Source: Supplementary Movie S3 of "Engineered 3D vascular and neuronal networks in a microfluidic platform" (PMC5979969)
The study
The authors grow motor neuron (MN) spheroids, made from human H9 embryonic stem cell-derived neural stem cells, in collagen gel with or without endothelial cells, and ask how the neuronal and vascular networks affect each other, in still culture or under flow.

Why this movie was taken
It records calcium in the neuronal network in a microfluidic device. Cells were loaded with the dye Fluo-8 AM (brighter when cytosolic calcium rises) and filmed on a fluorescence microscope. The intensity is shown in false colour, apparently from dark blue/purple (low) through orange to yellow-white (high). White circles mark two MN spheroids. The strip below plots "Mean intensity of Ca2+" over time (bar 1 min); the green square is probably the measured region, but this is not stated. The methods give 10 min recordings; the movie's frame interval, length scale, culture day, and whether endothelial cells or flow were present are not stated. Endothelial cells are not separately labelled.

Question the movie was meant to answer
Does calcium in the cells of the network change over time, and if so where, how often, and with what relation between cells?

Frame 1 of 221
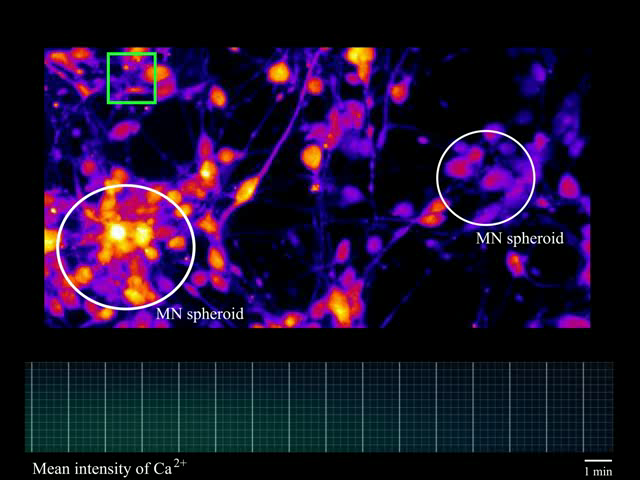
Motor neurons derived from human stem cells have built a network in this device: somata clustered in two spheroids, many more lying between them, and long neurites running through the gel. In neurons generally, depolarisation opens voltage-gated calcium channels and transmitter receptors can admit or release more calcium; pumps and exchangers then clear it over seconds. Fluo-8 reports that rise and fall in the cytosol, so the recording asks which cells fire or signal spontaneously, how often, and whether connected cells do so together.

At this moment the cells differ widely in Fluo-8 signal. The larger spheroid holds the brightest somata, packed closely, while the other spheroid is dimmer and more diffuse. Between them, a spindle-shaped cell extends a long, straight process, and paired cells beside the dimmer spheroid sit on another long process, both shapes consistent with neurons, though unlabelled endothelial or progenitor cells could be present. Some thin processes look beaded, perhaps varicosities or early degeneration. The box holds parts of larger somata and smaller structures, including one bright bead.

These differences cannot yet be read as activity: Fluo-8 is not ratiometric, so dye loading, cell thickness and focus also set brightness. The trace is still empty, so this is a starting picture, not a known resting state. Crossing neurites make communication possible, but do not show functional synapses.

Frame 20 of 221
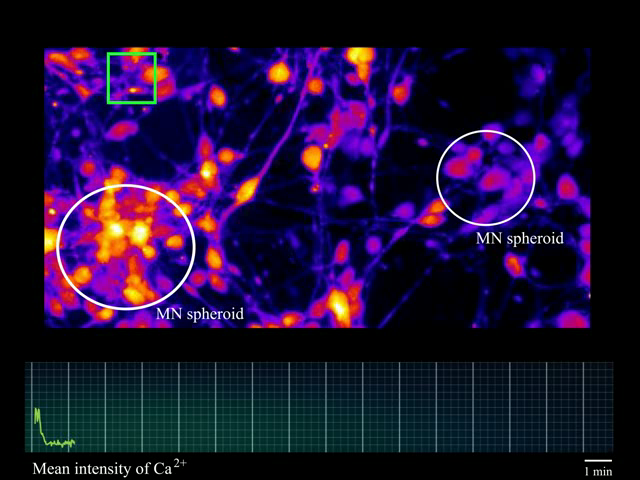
Cytosolic calcium falls in one bead-like structure inside the box. The trace opens high, shows two closely spaced peaks, drops within roughly 20 s by its scale bar, then stays low for about a minute. In the first frames the bead, with a fainter partner beside it, brightens briefly and then loses its Fluo-8 signal, while the boxed somata do not dim. The trace therefore seems to follow this small structure, perhaps a varicosity or process tip, as pumps and exchangers clear calcium after entry or release stops. The onset was not recorded, but bleaching or a focus shift would hardly single out one bead.

Other sites change without matching the trace. A flattened structure across the box from the bead gains signal late in the interval, while the trace stays low. A large cell in the lower central cluster brightens more than the paired cells. In the larger spheroid, the brightest soma loses signal gradually while its immediate neighbour stays bright. These differences in direction favour cell-specific calcium changes. The spindle-shaped cell, its process and the dimmer spheroid hold nearly steady, and nothing shows a wave or network-wide synchrony, although fast transients could fall between frames.

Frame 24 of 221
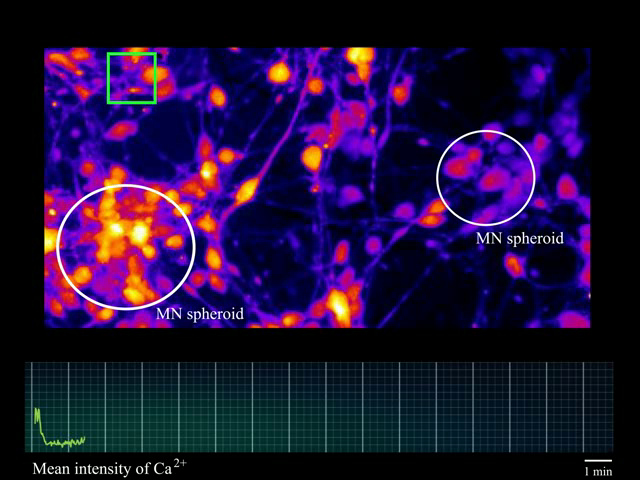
Calcium probably falls again in the flattened structure inside the box: its Fluo-8 signal drops back most of the way over roughly 20 s by the trace's scale bar, as pumping and exchange overtake entry or release. This rise and fall is slower than the bead's at the start. The trace does not follow it. It holds its low level and ends on a small upturn that barely exceeds the earlier ripples, so it could be noise or the foot of a new transient. The bead itself stays dim.

The spindle-shaped cell and its process, the round bright soma near the central cluster, the paired cells beside the dimmer spheroid and both spheroids keep nearly the same Fluo-8 signal. They brighten only slightly, and the cell-free gel does too, so a small haze or focus change is a likelier cause than calcium. The bright somata are therefore steadily bright, through dye load, thickness or sustained high calcium, rather than visibly firing in bursts. No signal passes visibly along the neurites, so there is still no evidence of coordinated activity.

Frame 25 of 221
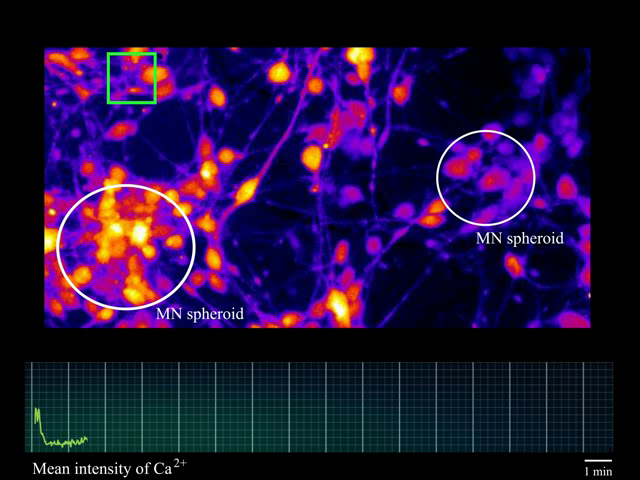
The network shows no clear calcium event over these roughly 5 s by the trace's scale bar. In the measured region, the small upturn noted earlier has stopped climbing and dips slightly, ending just above the lowest part of the baseline. Had it been the foot of a burst like the one that seemed to be ending at the start, calcium would probably have kept rising as channels opened, so a ripple or a very small, local rise is now more likely. A slow upward creep of the baseline remains possible.

The round bright soma, the cluster of somata below it and the paired cells beside the dimmer spheroid keep their Fluo-8 levels, and no signal moves along the processes joining them. Brief single spikes could still go undetected, because they may raise somatic calcium too little or decay between frames.

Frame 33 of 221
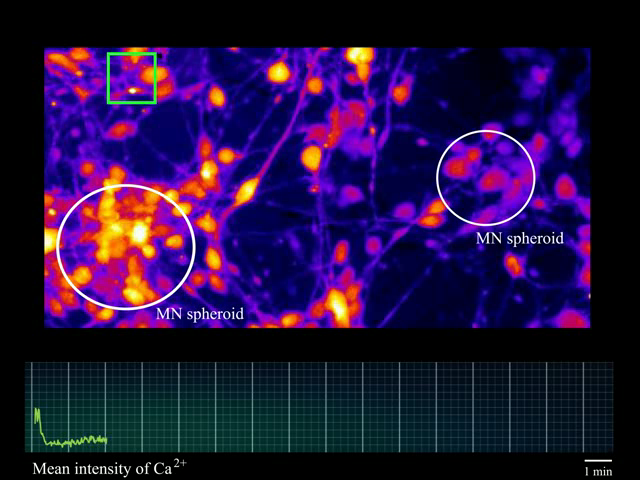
Calcium probably climbs a second time in the flattened structure inside the box. After dimming, it goes within about 20 s by the trace's scale bar from moderate Fluo-8 signal to among the brightest in the field, and is still bright at the end of the interval. The trace creeps up only slightly, although the bead's smaller change at the start moved it strongly. The trace therefore probably reports the bead and its close surroundings rather than the whole box.

A rise that builds and lasts this way does not fit a single spike. Repeated firing that outpaces clearance, or release from internal stores, could produce it. In cultured rat neurons, slow growth-cone waves rise over 3 to 40 s, last 20 to 200 s and do not need depolarisation (PMC4061854); this structure could be such a tip, though it is not identified. Having already fallen once, it is less likely to be an overloaded, dying cell.

The larger soma at the box edge, the round soma, the paired cells, the dimmer spheroid and even the cell-free gel all brighten modestly together. Haze or focus is therefore the simpler reading of that slow rise and of the trace's creep. The strong change is local, with no visible spread along neurites.

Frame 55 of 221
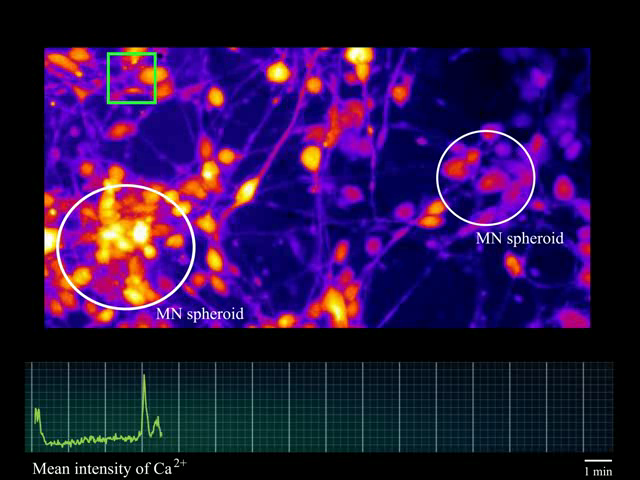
The bead inside the box takes up or releases calcium in a sudden flash. Its Fluo-8 signal about doubles from one frame to the next, its partner brightens with it, and both fade over roughly 15 s; a weaker flash of the bead follows about 30 s later. The trace, drawn some 10 s behind the image, shows the same sequence after about 3.5 min at low level: a jump above its opening peaks, a fall, then a smaller peak. A fast rise with slower clearance would fit channel opening during firing or a burst of store release in a varicosity or process tip. The boxed somata do not flash, so the source is subcellular or a very small cell.

The flattened structure fades well before this and stays quiet, so two small sites in one box act separately. A large cell in the lower central cluster also dims.

In the larger spheroid, the soma that had been dimming turns around, and it and patches beside it brighten steeply from about 20 to 30 s after the bead's first flash, far more than the slight gel haze. This could be local activity linked to the flash, but one coincidence cannot show it. The spindle-shaped cell and dimmer spheroid show no comparable change, so network-wide synchrony is not supported.

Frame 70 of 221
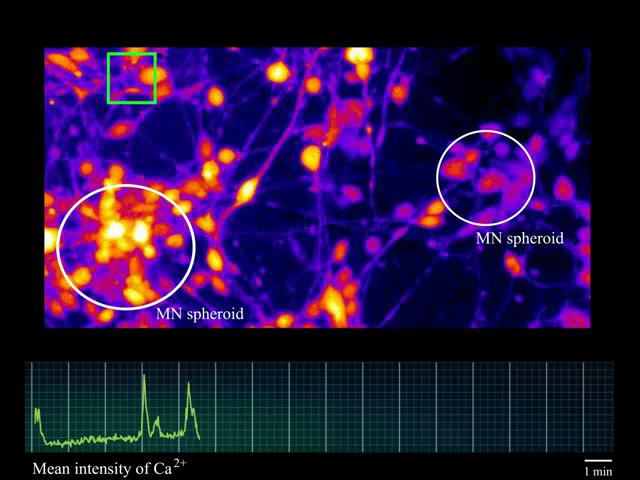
The bead inside the box flashes again. It and its partner brighten over about 10 s and dim in steps. The trace shows the same event, with a peak slightly below the previous large one, about 1.6 min later by the scale bar, and a shoulder on a fall of about 25 s. The repeat at the same spot makes this structure the likely source of the trace's fast transients. Slower clearance with a shoulder fits prolonged or repeated calcium entry or release. Two large peaks are too few to establish a rhythm.

Another small spot, touching the round bright soma near the central cluster, brightens strongly and fades within about a minute, beginning before the bead does. Small structures therefore have their own timing.

In the larger spheroid, the soma beside the persistently bright one reaches the top of the display range and stays there, while a neighbouring patch peaks and begins to fade; neither is timed to the bead. The spindle-shaped cell holds steady. The dimmer spheroid and paired cells rise and fall slightly with the cell-free gel, more likely a haze or focus change than calcium. That haze began falling only slowly while the bead flashed abruptly, so it does not explain the trace. Network synchrony remains unsupported.

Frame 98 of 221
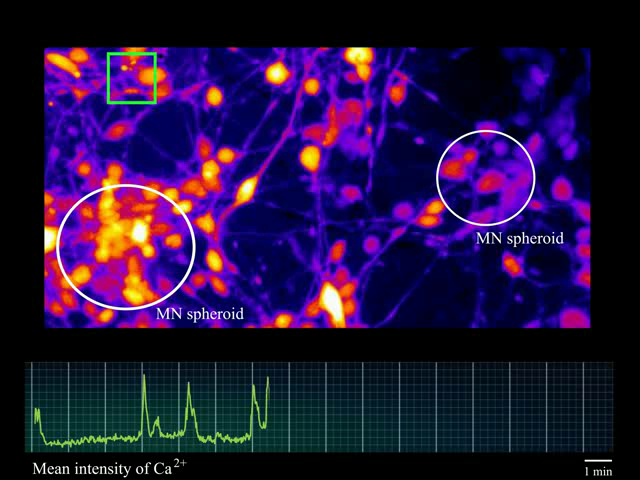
The bead inside the box flashes twice more after about 2 min near rest. It brightens within a frame or two, dims only part of the way, and brightens again about 30 s later, more strongly, with its partner joining both times. The trace repeats this pair. Renewed entry or release before clearance finished would explain the raised start of the second flash, and the irregular gaps argue against a fixed pacemaker. The boxed somata and the flattened structure do not flash, so every large transient so far belongs to one small site, probably a varicosity, process tip or tiny cell.

Other cells follow their own schedules. In the larger spheroid, the soma beside the persistently bright one fades while the trace is quiet. At about the same time, a cell in the lower central cluster brightens and stays bright for over a minute. A process pointing toward the dimmer spheroid, beside a soma at the edge of the upper cell groups, also lights up along its length and stays bright. Both rise before the bead flashes. Such long elevations suggest sustained entry or store release rather than one spike, although the process could also have moved into focus. The spindle-shaped cell and paired cells barely change, so activity looks local and asynchronous.

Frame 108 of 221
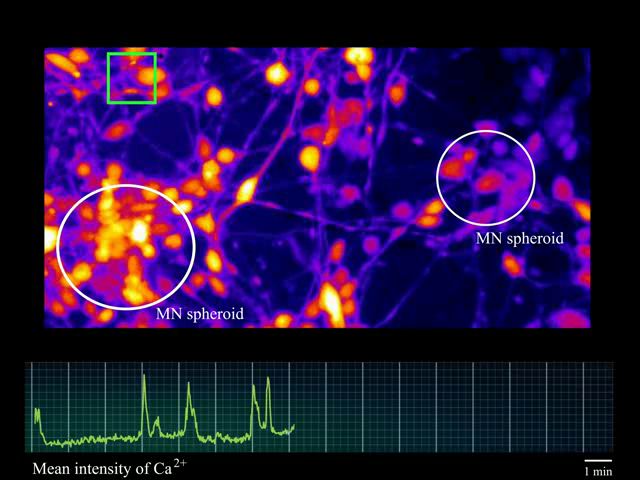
Calcium clears from the bead after the second flash of the pair. The bead and its partner lose their Fluo-8 signal within about 15 s by the scale bar, and the trace falls with them and stays flat for roughly half a minute. The trace settles above its earlier resting level and ends on a slight upturn, although the bead itself has dimmed fully, so another structure near it or background light probably supplies the offset.

Other sites change in opposite directions. The bright cell in the lower central cluster begins to dim, and the process that had lit up beside the upper cell groups fades. Meanwhile a cell beyond the dimmer spheroid brightens strongly, starting as the bead's second flash ends and levelling off within about 40 s. A long process running from near the spindle-shaped cell toward the dimmer spheroid also gains signal over tens of seconds. It is too long to have grown in that time and too slow to be a single action potential; sustained calcium entry along a neurite is possible, as is a shift into focus. The spindle-shaped soma and paired cells hold steady, so no cell-to-cell transfer is shown, and activity again looks local and asynchronous.

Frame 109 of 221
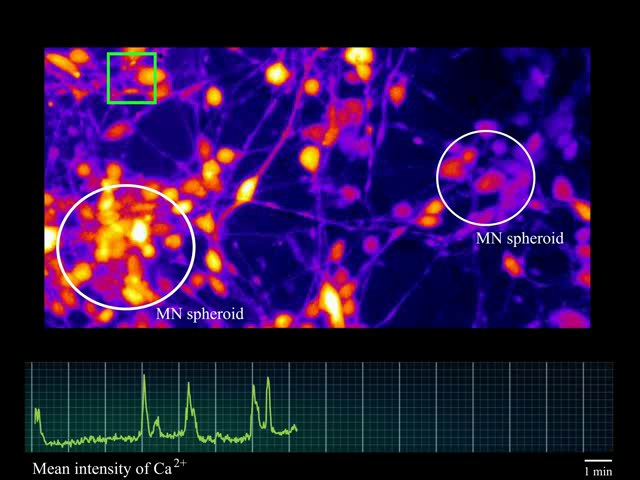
The network shows no clear new calcium event over these roughly 5 s by the trace's scale bar. In the measured region, the slight upturn has stopped and dips back toward the raised baseline. It has not built into another flash, and the bead stays dim. Mean signal still sits above its level before the paired flashes, so weak continuing entry near the bead, background light or slow focus drift all remain possible.

The spindle-shaped cell, the paired cells, the recently brightened cell beyond the dimmer spheroid and the somata of both spheroids hold nearly the same Fluo-8 signal. Several thin processes around the paired cells look slightly crisper together while their somata stay steady, which fits image compression better than firing. The long process had gained its signal gradually before this moment, so that sharpening does not account for it. No signal visibly travels between cells.

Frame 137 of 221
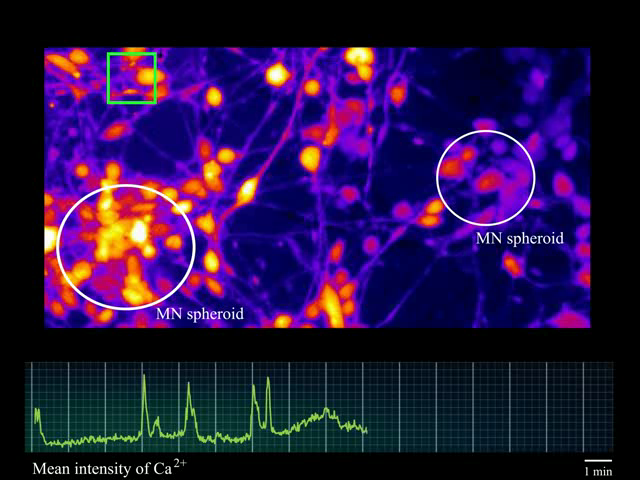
A slow calcium swell replaces the flashes. The trace climbs for a little over a minute by the scale bar, partly falls within about 40 s, then drifts down above its original resting level. The bead and its partner stay quiet. Instead, a short process segment hanging from the soma at the box edge, just beside them, brightens slowly, reaches its maximum with the trace and fades with it. The swell therefore probably has a different source from the flashes: store release or weak repeated entry in this segment. The gel brightens and fades slightly too, so haze may add a little.

Elsewhere, somata beside the persistently bright one in the larger spheroid gain and partly lose signal over similar minutes, and a small spot outside the box brightens suddenly for about 20 s as the swell climbs. One overlap does not establish a link.

Meanwhile, the cell beyond the dimmer spheroid loses nearly all its gain in a little over a minute, and the long process toward that spheroid fades over a similar time. The process may belong to this cell; their shared timing, with the paired cells nearly steady, weakens a focus explanation. The bright cell in the lower central cluster keeps dimming. Sites therefore differ in direction, and network-wide synchrony remains unsupported.

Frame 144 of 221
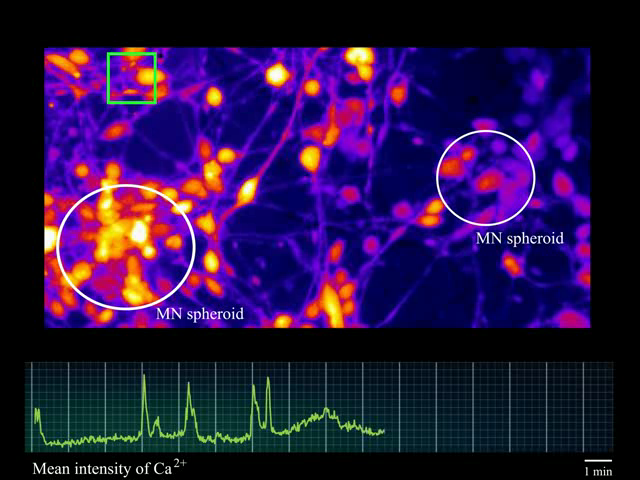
The slow calcium swell ends and the measured region settles. Over roughly 40 s by the scale bar, the trace drifts down and then flattens at about the level it held just after the paired flashes, still above its original rest. The process segment that swelled with it has also returned to about its earlier signal, and the bead stays quiet. Rise and fall together took about 3 min, with the fall lasting longer than the rise. Since the bead cleared its flashes in about 15 to 25 s, slow pumping alone would not readily explain such a fall, although the segment could clear calcium more slowly. More likely the source itself tapered, for example weak entry dying away or store release ending. Focus drift is a weaker explanation, because the larger soma in the box kept brightening instead. The raised floor was already there before the swell, so it needs a separate cause, such as background light or higher resting calcium nearby.

The spindle-shaped cell, the paired cells and the somata in both spheroids hold nearly steady, so no cell shows a response linked to the swell's end.

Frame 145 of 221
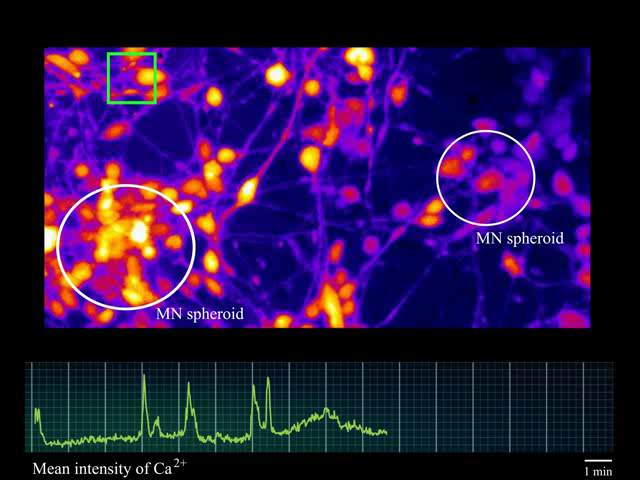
The network shows no new calcium event over these roughly 5 s by the trace's scale bar. In the measured region, mean Fluo-8 stays flat within its usual ripple, at the raised floor it reached after the slow swell. Calcium entry and clearance there are therefore roughly balanced again, or the remaining offset is a lasting focus change; so short an interval cannot separate the two. The boxed cells show no flash.

The paired cells, the somata in and around the dimmer spheroid, the spindle-shaped cell and the larger spheroid all keep their Fluo-8 levels. Thin processes near the dimmer spheroid differ only by slight blurring, which fits compression better than a calcium change. No signal moves along them, so this pause adds no evidence of communication between cells. It is also far shorter than the earlier quiet gaps between bursts, so it does not suggest that activity has ended.

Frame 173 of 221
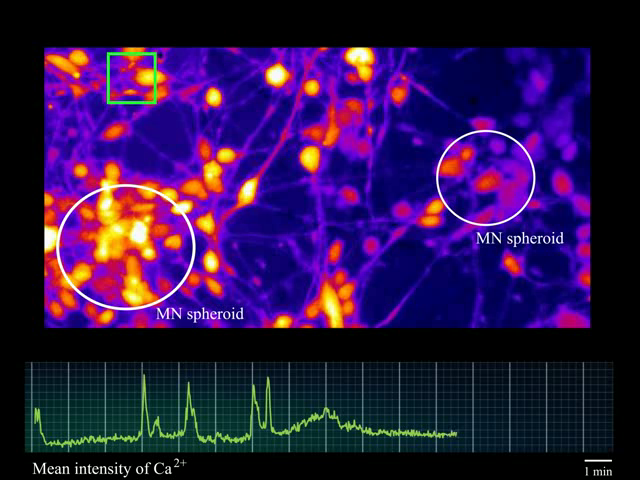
The measured region has gone quiet. For about 2.5 min by the scale bar the trace stays nearly flat, sagging slightly but still above its original rest, and the bead does not flash. About 7 min have now passed since the last fast transient, longer than any earlier gap, so the bead may have become less excitable. Lost synaptic drive, slow potassium currents or light damage could do this, but a few irregular flashes cannot rule out a chance pause. The slight sag could be slow clearance or bleaching; the cell-free gel brightens meanwhile, so haze does not drive it.

The rest of the network is not silent. In the larger spheroid, the soma beside the persistently bright one slowly gains Fluo-8 signal again, its third such rise, which suggests repeated store release or entry lasting minutes. Near the end, the process pointing toward the dimmer spheroid from the upper cell groups lights up a second time while its neighbours keep their signal. A second appearance at the same place fits recurring calcium entry, though movement into focus is possible. The spindle-shaped cell and paired cells stay steady.

The trace already spans about 15 min by its bar, whereas the methods give 10 min recordings, so my durations may be too long.

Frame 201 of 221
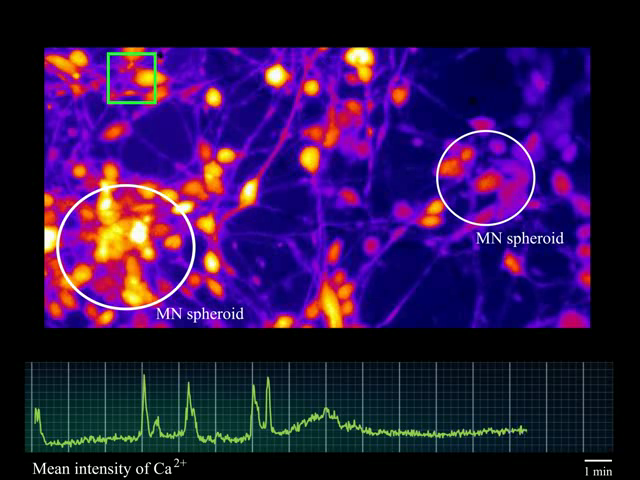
Calcium in the measured region stays free of flashes but slowly turns upward. Over about 2.5 min by the scale bar, the trace stops sagging and rises slightly, to just above the floor it reached after the slow swell. Entry may again slightly exceed clearance through weak activity, a small membrane leak or store release. The cell-free gel does not brighten, so haze is not an obvious cause, but focus drift remains possible. A similar creep preceded the first large flash; one precedent cannot show that another is coming. The bead, its partner and the flattened structure do not flash.

Elsewhere, earlier rises run down. The process pointing toward the dimmer spheroid returns to its low level within about a minute and a half. In the larger spheroid, the soma beside the persistently bright one dims, while adjoining patches gain signal and then partly lose it. Neighbours changing in opposite directions favour separate calcium cycles over focus. In differentiating human midbrain stem cells, transients depend largely on internal stores and recur about three times in 20 min (PMC5671755), a comparable pace. The spindle-shaped cell, paired cells and dimmer spheroid nearly hold their levels, with no signal travelling along neurites, so network-wide synchrony still has no support.

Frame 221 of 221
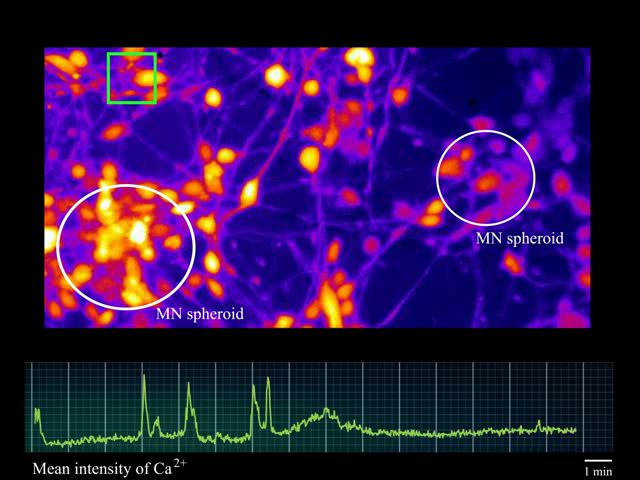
The bead inside the box flashes once more, weakly. The trace jumps about half a minute into this interval by the scale bar, to roughly a sixth of the large transients' height, and clears within about 10 s. The same bead that made the large flashes brightens slightly at about this time and fades again, while the boxed somata and the flattened structure do not. That match makes a small real calcium rise more likely than an intensity glitch. The trace then stays flat for over a minute, so no larger flash follows. The site was not silenced, though its weak output still suits lowered excitability or a smaller store.

The spindle-shaped cell, paired cells and lower central cluster stay steady; patches that had brightened in the larger spheroid ease back, with no signal along neurites. Across the movie, calcium therefore changes locally and irregularly, in small structures as well as in a few somata and processes, with no demonstrated cell-to-cell coordination. The boxed trace follows little more than one site, so it cannot exclude it.

The finished trace spans about 20 min by its bar, twice the stated 10 min recording, so my durations may be about twofold too long.

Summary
Stem cell-derived motor neurons form somata-rich spheroids and long neurites. Calcium entry or store release raises cytosolic Fluo-8 signal, and pumps and exchangers lower it. The fast transients in the trace come mainly from one bead-like structure in the box, with a fainter partner. By the trace's scale bar (possibly twofold too long), the bead was already raised at the start and cleared within about 20 s. It flashed again at about 4.1 min (with a smaller rebound near 4.5), 5.7, 8.2 and 8.7 min, with falls of roughly 15 to 25 s, although the first of the last pair had not cleared when the second began. A slow swell from about 9 to 13 min, peaking near 11, matched a neighbouring process segment instead. Only one weak flash of the bead followed, near 19 min.

Elsewhere, a flattened structure in the box rose twice early without moving the trace, and a spot by the round bright soma flashed once. Somata in the larger spheroid rose and fell slowly, one of them three times. A cell in the lower central cluster brightened for over a minute. A cell beyond the dimmer spheroid and a long process rose before frame 108 and faded by frame 137; another process lit up twice (frames 98 and 173). Many other somata changed only with the slow, field-wide brightening that the cell-free gel shared, so brightness itself did not mean firing.

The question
The movie answers partly. Calcium does change over time: the bead shows four large, irregular flashes (frames 55, 70 and 98) and a weak one (frame 221), and the trace a slow swell (frames 108 to 144). Changes outside the box are local and last from tens of seconds to minutes (frames 20, 55, 70, 98, 108, 137, 173 and 201). They are mostly not timed to the flashes, and some move in opposite directions, so network-wide synchrony is not supported. Spheroid somata brightened soon after the first large flash (frame 55), but later flashes did not repeat this. Frequency is plotted for one small site only, with uncertain timing. Relations between cells remain unresolved: there is one trace, no visible spread along neurites, slow sampling, and slow haze or focus drift. Electrical firing and synaptic transmission were not measured.

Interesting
1. One bead and its partner produce every fast transient in the trace, while boxed somata do not flash, and a flattened structure nearby has its own slower rises. They could be varicosities or process tips with their own calcium entry or stores; growth-cone waves in rat neurons are slow and independent of depolarisation (PMC4061854). Confidence is high for the location, low for the identity and mechanism. Fast confocal imaging with neurite and synaptic markers, then tetrodotoxin, calcium-channel blockers or store depletion, would separate these.

2. Large flashes stop after the pair, and the swell that follows belongs to another structure. The bead may have become less excitable, through slow potassium currents, lost drive or light damage. Confidence is low, because few events were recorded. Longer recordings at varied light dose, with patch clamp and a potassium-channel blocker where the cell can be reached, would test this.

3. Spheroid somata and long processes carry calcium rises lasting a minute or more. A long process and a cell beyond the dimmer spheroid rise and fade over similar times (frames 108 to 144) and may be one cell, or linked cells. Store-dependent transients recur slowly in other human neural stem cells (PMC5671755). Confidence is moderate for the changes and low for the link. Sparse labelling, stimulation of the cell, store depletion and a z-stack to exclude focus would test it.

